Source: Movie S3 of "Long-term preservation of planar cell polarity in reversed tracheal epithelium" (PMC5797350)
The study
The authors cut out a tracheal segment containing three cartilages in rats and sew it back, either inverted end to end or, in controls, in its original orientation. They then examine planar cell polarity of the airway epithelium.

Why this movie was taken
It shows the control group 2 months after surgery. Excised trachea was stained with FITC-labelled wheat germ agglutinin (green) to make ciliary movement visible, and the luminal surface was filmed with a high-speed camera on an upright fluorescence microscope at 125 frames/s. Labels in the frames name the normal region first and, by the end, the treated (removed and replaced) region; playback is marked ×0.5 speed. Scale bar 25 µm. Which way pharynx and lung lie in the frame is not stated.

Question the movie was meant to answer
How do the cilia move in the normal and treated regions, and in what direction do they beat in each?

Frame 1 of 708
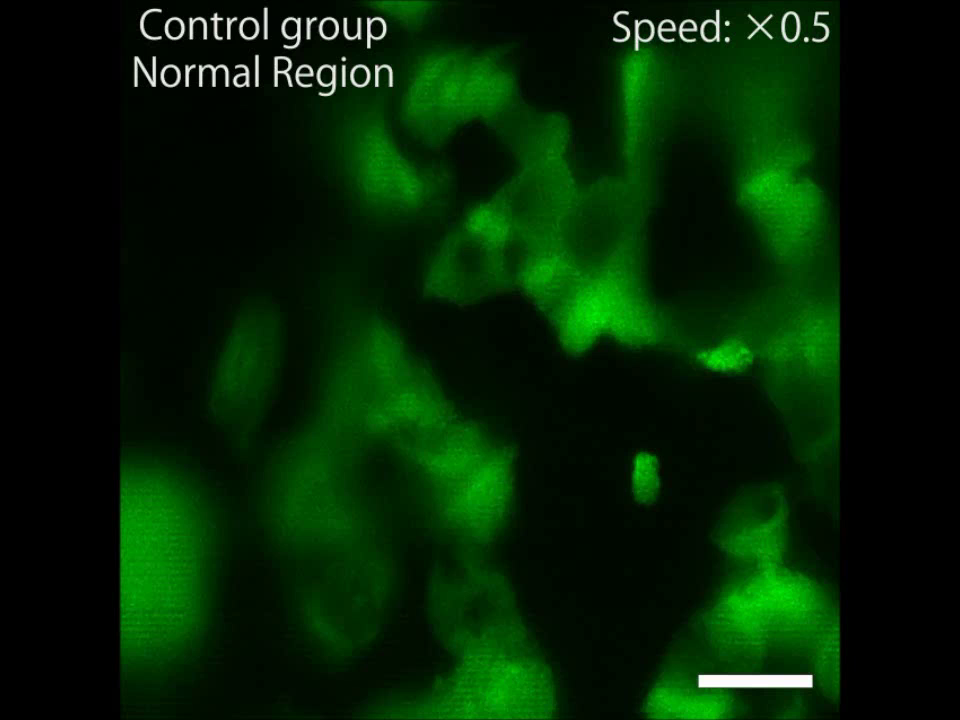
This is the luminal surface of a rat trachea, where multiciliated cells share the epithelium with secretory cells, above basal cells that can replace both. In airway cilia generally, dynein drives a fast, extended effective stroke and a slower, bent recovery stroke, so coordinated tufts carry mucus toward the pharynx. Planar cell polarity proteins, such as Vangl and Frizzled on opposite sides of each cell, help align the basal bodies and so set the stroke direction. This control asks whether a segment cut out and resewn in its original orientation still beats in line with its normal neighbour two months later. It separates the effects of surgery from those of inversion.

The normal region comes first. Wheat germ agglutinin binds sialic acid and N-acetylglucosamine, so it labels the ciliary surface but also mucus and other cell coats. The labelled patches, about one to a few cells wide, are probably ciliary tufts, some with frayed edges. The dark areas between them are probably non-ciliated, weakly labelled or out-of-focus cells. The small isolated bright body could be a lone tuft or secreted material. One still image cannot show whether the cilia are beating, or which way; patch shape alone does not reveal polarity.

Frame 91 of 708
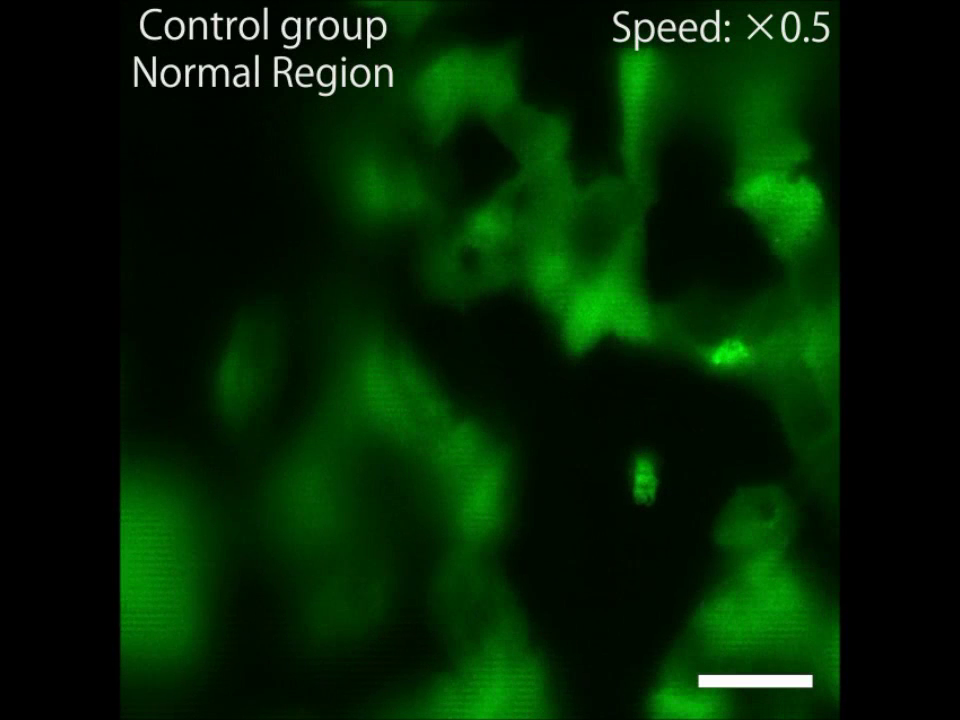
The cilia in the normal region are beating, about eleven times a second if the file plays at the usual 30 frames per second, so one beat takes about five or six frames. Tuft margins change shape rhythmically while the cells and dark gaps between them stay put. The brightest tuft, beside the large dark gap, ends in two lobes, narrows to a point, broadens, and is lobed again. Its edge moves by only 2-4 µm, within reach of airway cilia a few micrometres long. Dynein-driven bending of anchored axonemes fits this rhythm better than cell movement or drifting mucus, which should produce net displacement. The rate is close to the 12 Hz or so reported for lectin-stained human trachea (PMC7468155).

The small isolated body hardly takes part: its brightness changes at the beat rate are less than a tenth of those in the tuft. It is therefore more likely bound secretion or debris than a lone beating tuft. The slower softening and dimming of some patches may be focus change rather than altered beating.

The beat phase is not random across the tissue. Within most tufts the brightening travels across the cells toward the fringed side that borders the large dark gap, although other tufts run at an angle to this. This is a wave direction; the effective stroke may point with it or against it.

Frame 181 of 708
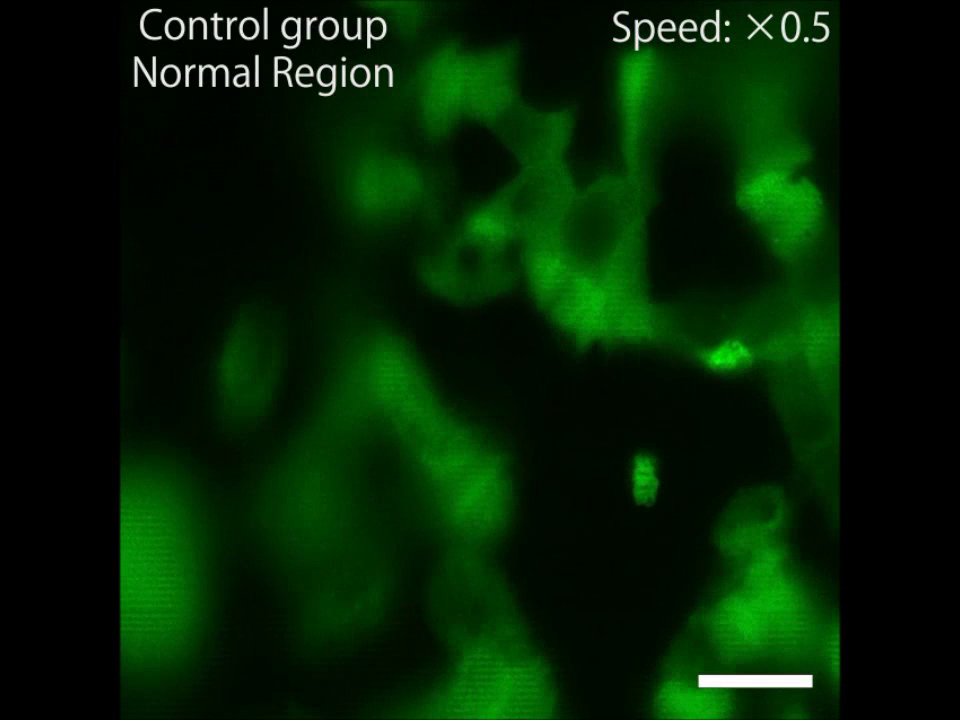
The cilia of the normal region keep beating at about eleven strokes a second, and the brightest tuft shows the beat as a repeating pattern. Its margin beside the large dark gap goes from two lobes to a blunt edge, sharpens to a point, then returns to nearly the same two lobes, often within a few frames. Such recurrence fits many anchored cilia bending together in a stereotyped dynein-driven cycle. Drifting mucus would be unlikely to restore the same outline. The cells and gaps do not shift measurably, so the epithelium itself is not moving.

Some out-of-focus patches dim and then brighten again, so bleaching is a poor explanation. Their cilia are probably sweeping through the focal plane, though slight focus shifts could contribute. The small isolated body still keeps its shape, as bound secretion or debris would.

The wave of brightening again crosses most tufts toward the same fringed side, so neighbouring cells share a polarity over the whole field, as planar cell polarity would give. When many beats are averaged, the tuft's margin creeps outward over about half to two thirds of the cycle and in places withdraws somewhat faster. In airway cilia generally the effective stroke is the shorter phase, about a third of the beat (PMC5845650), so it may point back from the fringe over the cell, against the wave; here the asymmetry is weak.

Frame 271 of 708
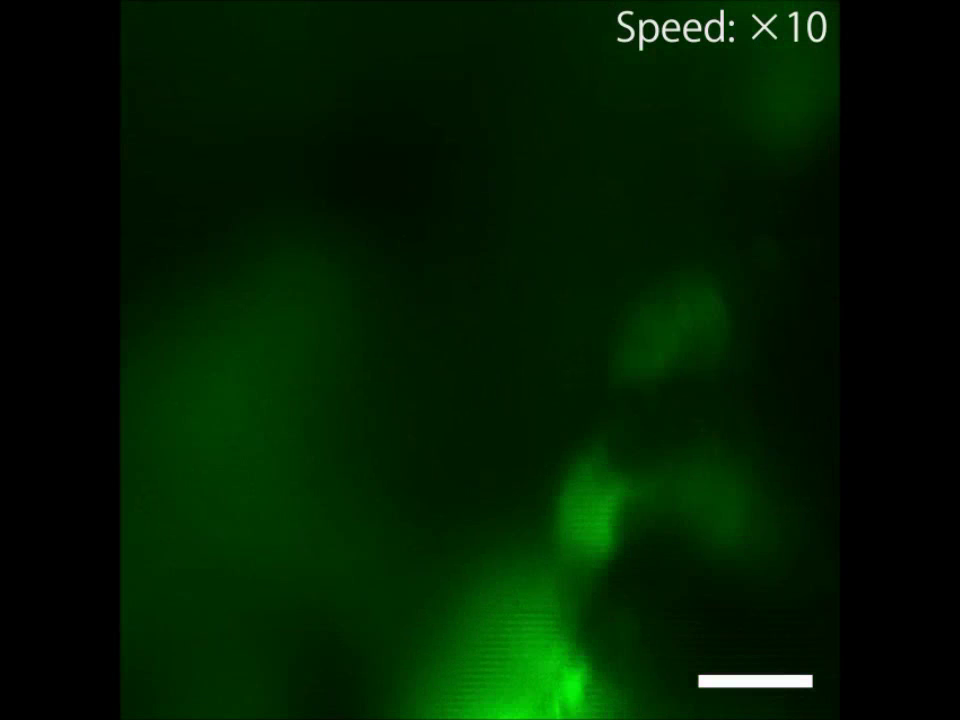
The normal region's cilia beat at an unchanged rate, about eleven strokes a second, as long as the sharp view lasts, and the wave of brightening still runs toward the same fringed side. The brightest tuft again alternates between a frayed edge and a single point, and neighbouring patches, including the oval one, change outline and recover. The small isolated body keeps almost the same shape meanwhile, so the tuft changes are not whole-field movement. For the last few frames before the view moves, everything including the cilia is nearly still. All tufts could hardly stop together between two beats, so this is probably a held picture, not ciliary arrest.

The cells and this body then blur and shift together, and a different stretch of epithelium appears with the region label gone and playback at ×10. This is a change of focus and field, not lost cilia or stopped beating. The observer is probably travelling along the same trachea toward the replaced segment; if orientation is kept, beat directions can be compared. The dim, blurred patches may reflect uneven surface height, and at this speed their polarity and beating cannot be judged. The wave in the normal region has a clear direction, while its effective stroke is only probably against that wave.

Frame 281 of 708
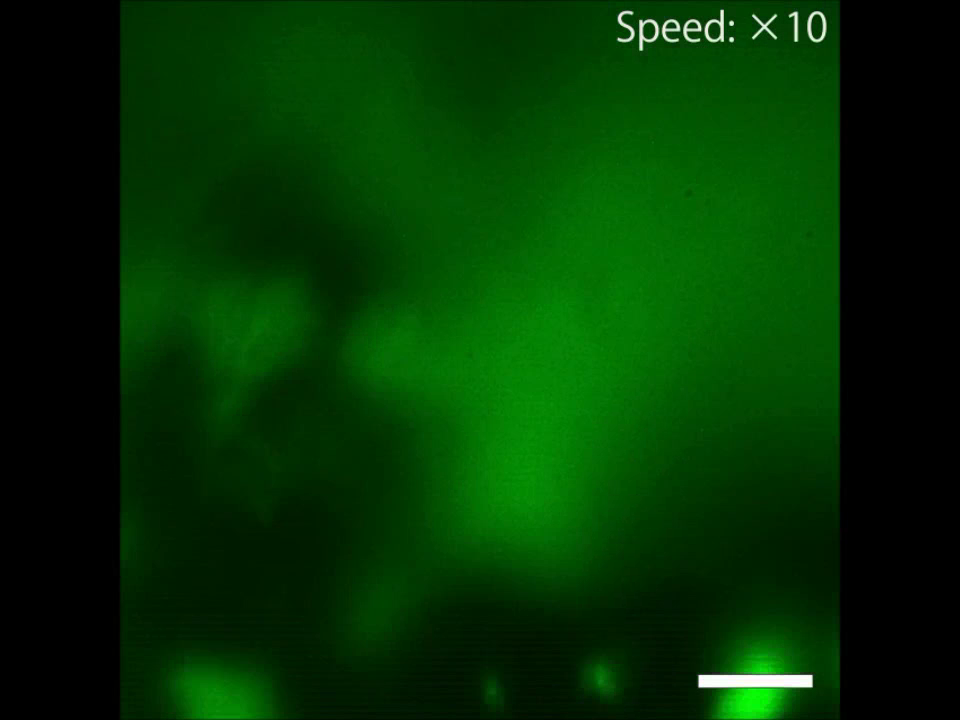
The epithelium being crossed on the way, presumably, to the replaced segment is patchy, with strongly lectin-binding areas beside nearly unlabelled ones. Some compact patches a few to about 20 µm across look like the ciliary tufts seen earlier, and one area briefly shows fine, roughly parallel streaks that could be cilia lying side by side, although motion blur could also produce them. A much broader, diffuse bright region, tens of micrometres wide, then passes through the view. It probably lies out of the focal plane and could be a raised fold or retained mucus, whose sialylated glycans also bind wheat germ agglutinin; a healed suture line is possible, but nothing here identifies one.

Compact patches sharpen while this region stays blurred, which supports the earlier idea of an uneven surface. Whole groups of structures shift together as new ones enter, so this is travel across the tissue, not cell migration or mucus transport. At ×10 playback, with the field moving, neither beating nor stroke direction can be judged here.

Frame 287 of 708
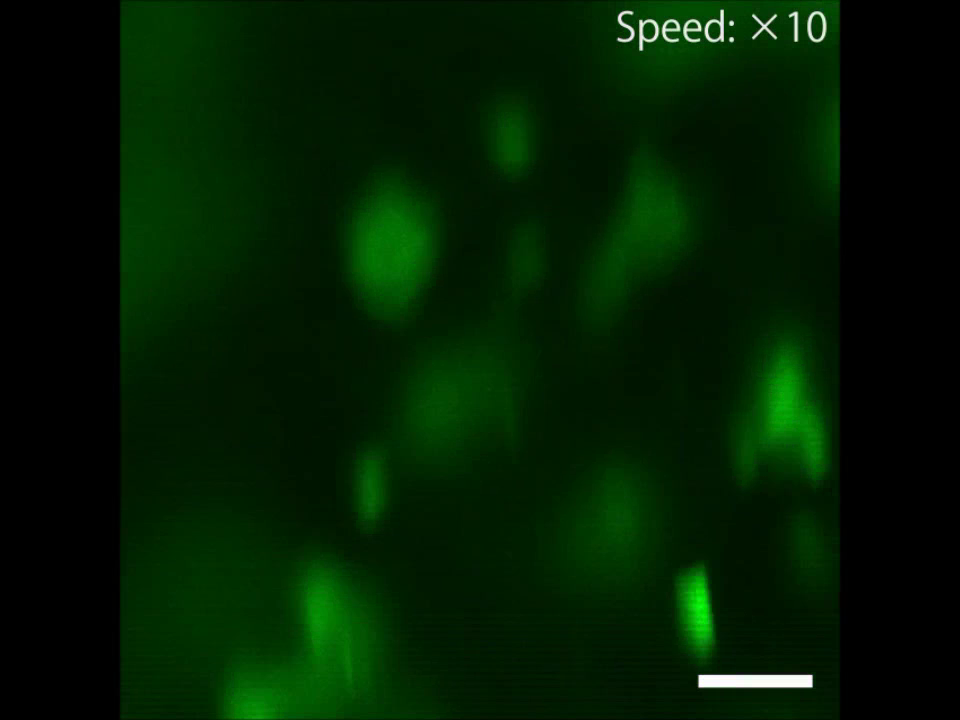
The epithelium now in view probably has scattered ciliary tufts, separated by wide areas that bind little lectin and are likely non-ciliated or out of focus. An oval patch, a small rod-like one and a paler neighbour keep their spacing as they cross the field together, so they are anchored structures. The broad diffuse region leaves in the same direction, which favours a raised fold or adherent mucus over freely flowing mucus.

One bright patch splits into pointed prongs, like the lobed tuft in the normal region, and may be cilia gathered into bundles. Many patches are elongated along the direction of travel, so motion blur could explain their shared orientation; it is not evidence of planar polarity.

The wide spacing could reflect a ciliated population still recovering from surgery, since ciliated cells differentiate late in airway repair, but normal variation or uneven focus would look similar. Beating and stroke direction cannot be judged during this transit.

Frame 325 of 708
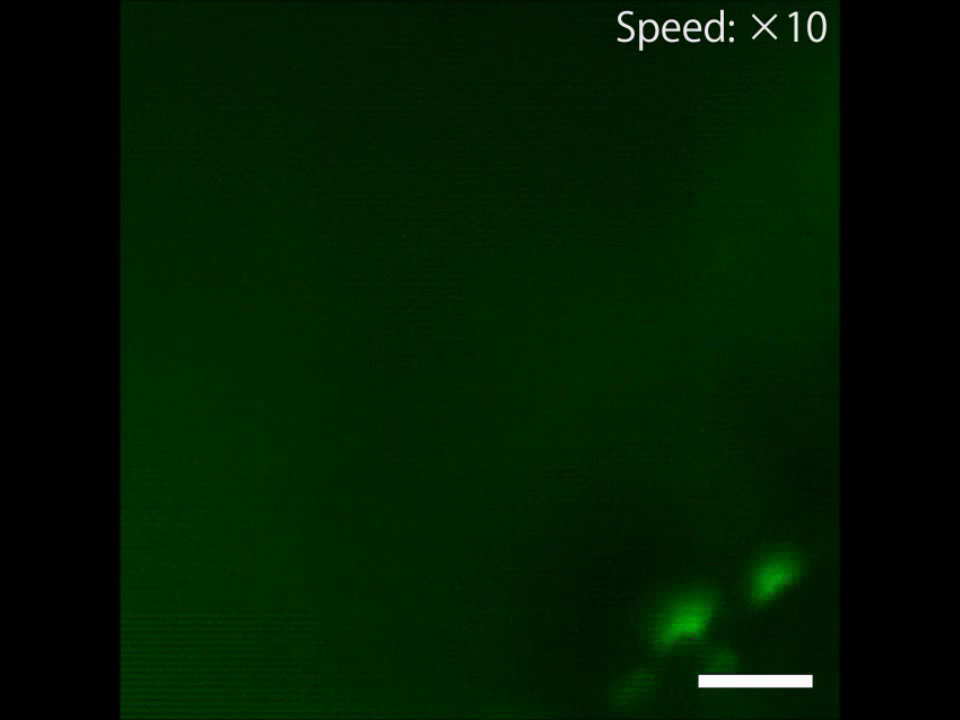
The epithelium reached here has few lectin-labelled tufts: the scattered patches thin out, leaving only a small cluster of compact patches, about 10-15 µm long, beside a wide, almost featureless area. Few ciliated cells may have re-formed here, as could happen near a healing join, where in injured airways generally basal cells cover the wound before ciliated cells differentiate. But the featureless area carries a faint, even haze, as expected if labelled cilia or mucus lie above or below the focal plane. An uneven surface is therefore at least as likely as real loss of cilia, and no suture line can be identified.

Midway, a cluster of patches appeared rounded with small side lobes, and the last patches are elongated along a different axis from the earlier ones. This strengthens the view that the shared elongation seen before was mainly motion blur, not planar polarity. The tissue is still being traversed, so neither beating nor stroke direction can be read.

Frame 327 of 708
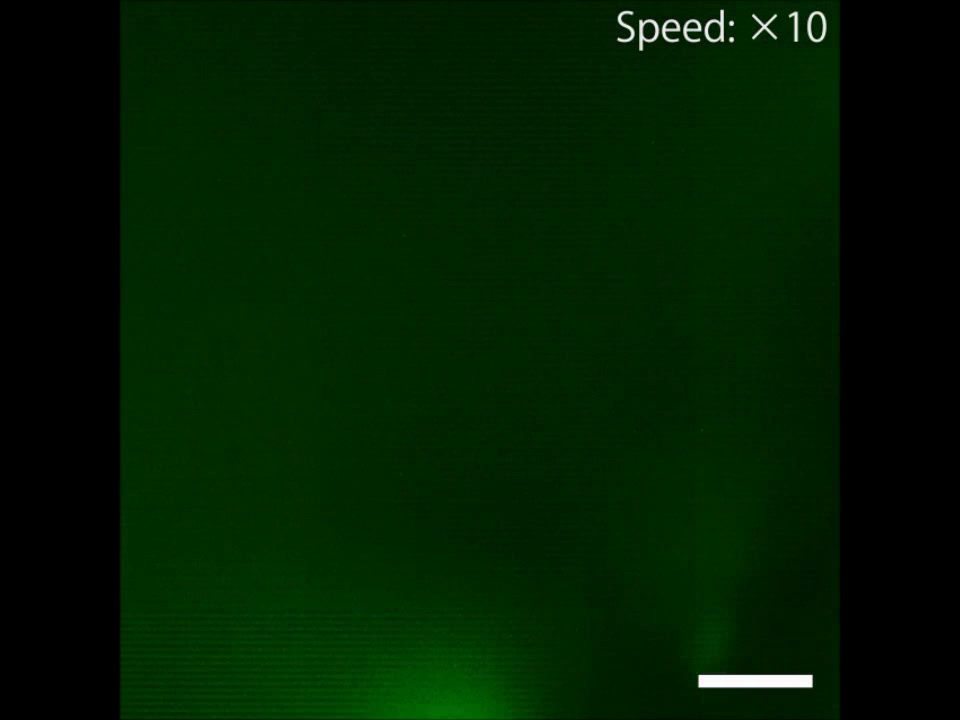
The epithelium here shows no sharply resolved ciliary tufts. The small cluster seen just before has left the view or gone out of focus, which is too abrupt for cells shedding cilia and fits continued travel across an uneven surface. What remains is a faint haze, a diffuse lectin-binding area about 30 µm across entering at the edge, and a dim streak that fans out over tens of micrometres. Airway cilia are only several micrometres long, so the streak is not individual cilia seen lengthwise. It is probably a tuft smeared by motion or defocus, or a strand of mucus.

The diffuse area could be a group of ciliated cells, a raised fold or retained mucus below or above the focal plane. The haze shows labelled material out of focus, so the near-blank area is still not evidence of a cilia-free repair zone or a suture line. Beating and polarity remain unreadable here.

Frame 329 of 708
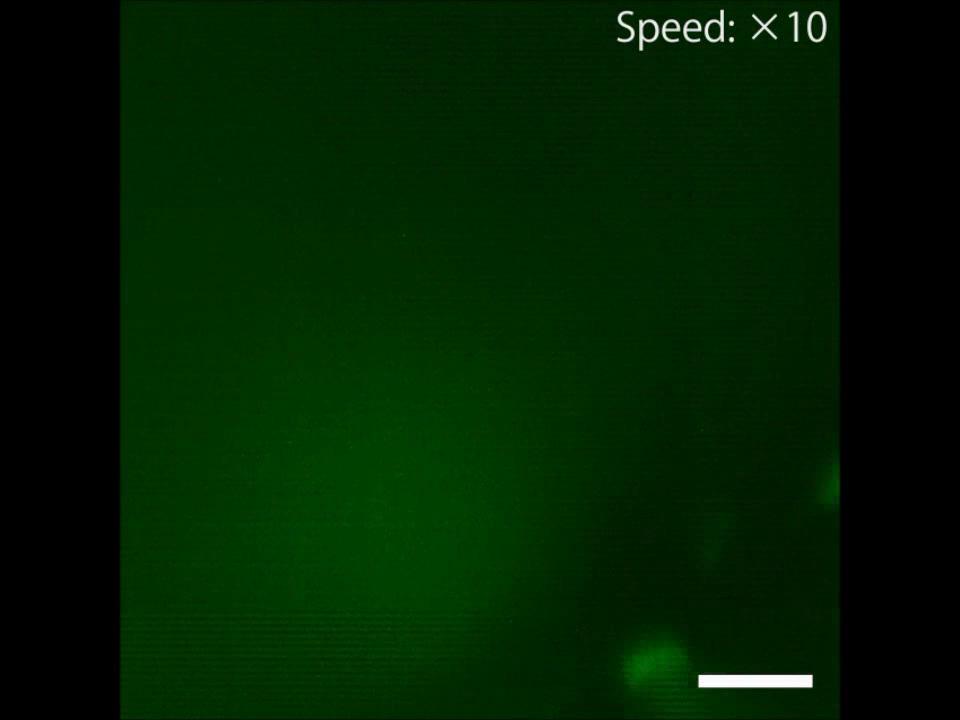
The epithelium coming into view again carries compact lectin-binding patches, so the near-blank stretch was short and gives little support for a broad cilia-free repair zone. One rounded patch, about 14 µm across, has a fairly definite edge, and part of another sits at the field margin. Each could be the tufts of one or a few neighbouring ciliated cells, though a mucus plug at a secretory cell or gland opening would bind wheat germ agglutinin too.

The diffuse area now appears as a dim haze some 70 µm or more wide, so the earlier 30 µm estimate probably caught only part of it. It is too broad for a single tuft and, blurred beside a sharper patch, probably lies at another height, as a raised fold, a ciliated group or a mucus sheet would. These changes fit continued travel and refocusing. Nothing marks a suture line, and beating and stroke direction remain unreadable.

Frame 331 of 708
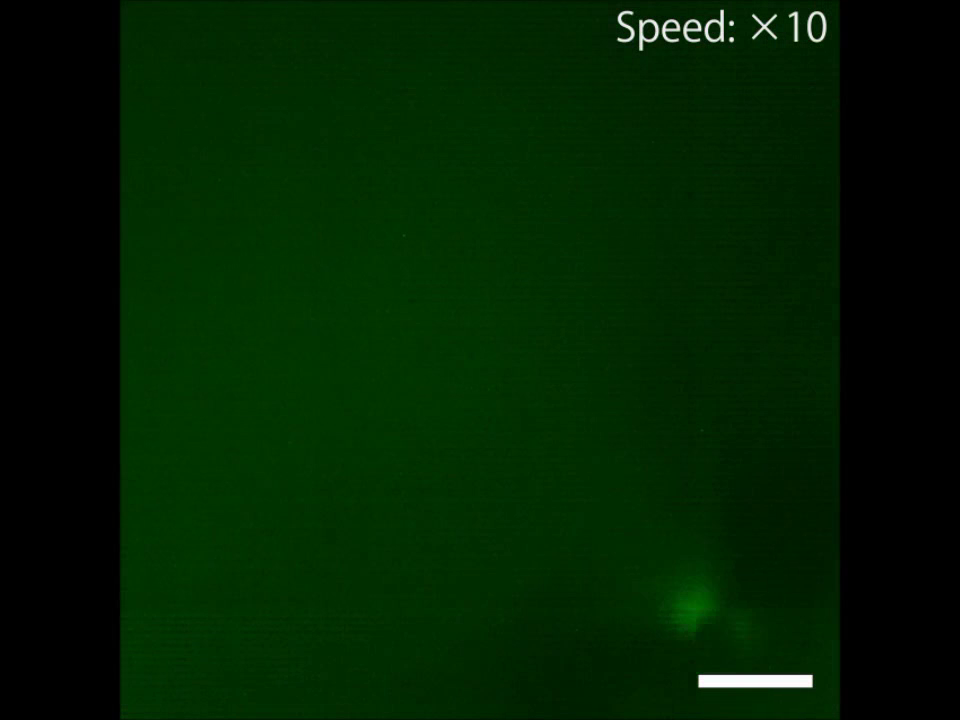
The epithelium at this stop still shows very few resolvable ciliary tufts: one compact lectin-binding patch, now about 10 µm across, with a smaller, fainter one beside it. The brighter patch could be the rounded one seen just before, shifted about 15 µm and less sharply edged, or a different one, since ×10 playback skips too much to follow it with certainty. A pair this close could be the tufts of two neighbouring ciliated cells, though mucus at secretory cell openings would bind wheat germ agglutinin too.

The broad haze has lost its brighter centre and spread thinly over most of the field. Such rapid flattening fits a ciliated group, fold or mucus sheet moving further out of focus or out of view, rather than mucus being cleared. The sparse appearance therefore still cannot be taken as loss of ciliated cells after surgery, and neither beating nor polarity can be read.

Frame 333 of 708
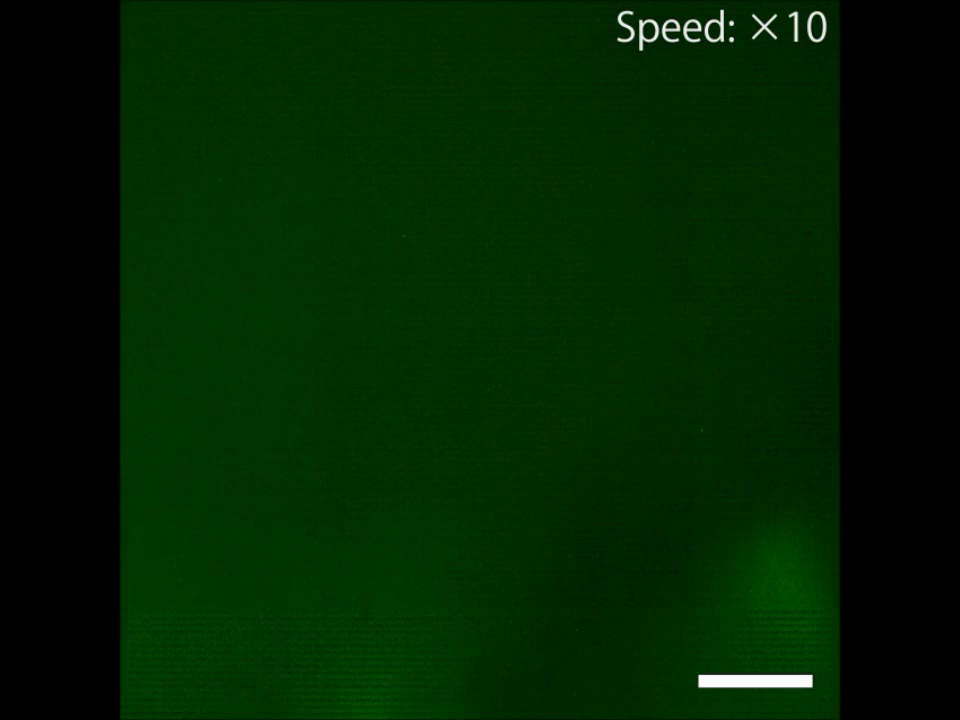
The epithelium passing through view still shows no ciliary tuft sharp enough to judge. The compact pair has gone, and a softer lectin-binding patch about 20 µm wide lies roughly 20 µm from where the brighter one was, with part of another at the field edge. The switch happens within a single frame at ×10, then little changes. Regrowing cilia or spreading mucus would hardly do this so abruptly, so continued travel, perhaps with a focus change, is the likelier cause.

The patch could be the same tuft blurred, or a new group of a few ciliated cells at another height; mucus on the surface would also bind wheat germ agglutinin. The fine, evenly spaced lines crossing both patches are an image artefact, not rows of aligned cilia, so they say nothing about planar polarity.

The surrounding haze persists, so sparse tufts still cannot be read as failed ciliary recovery, and beat direction remains unreadable.

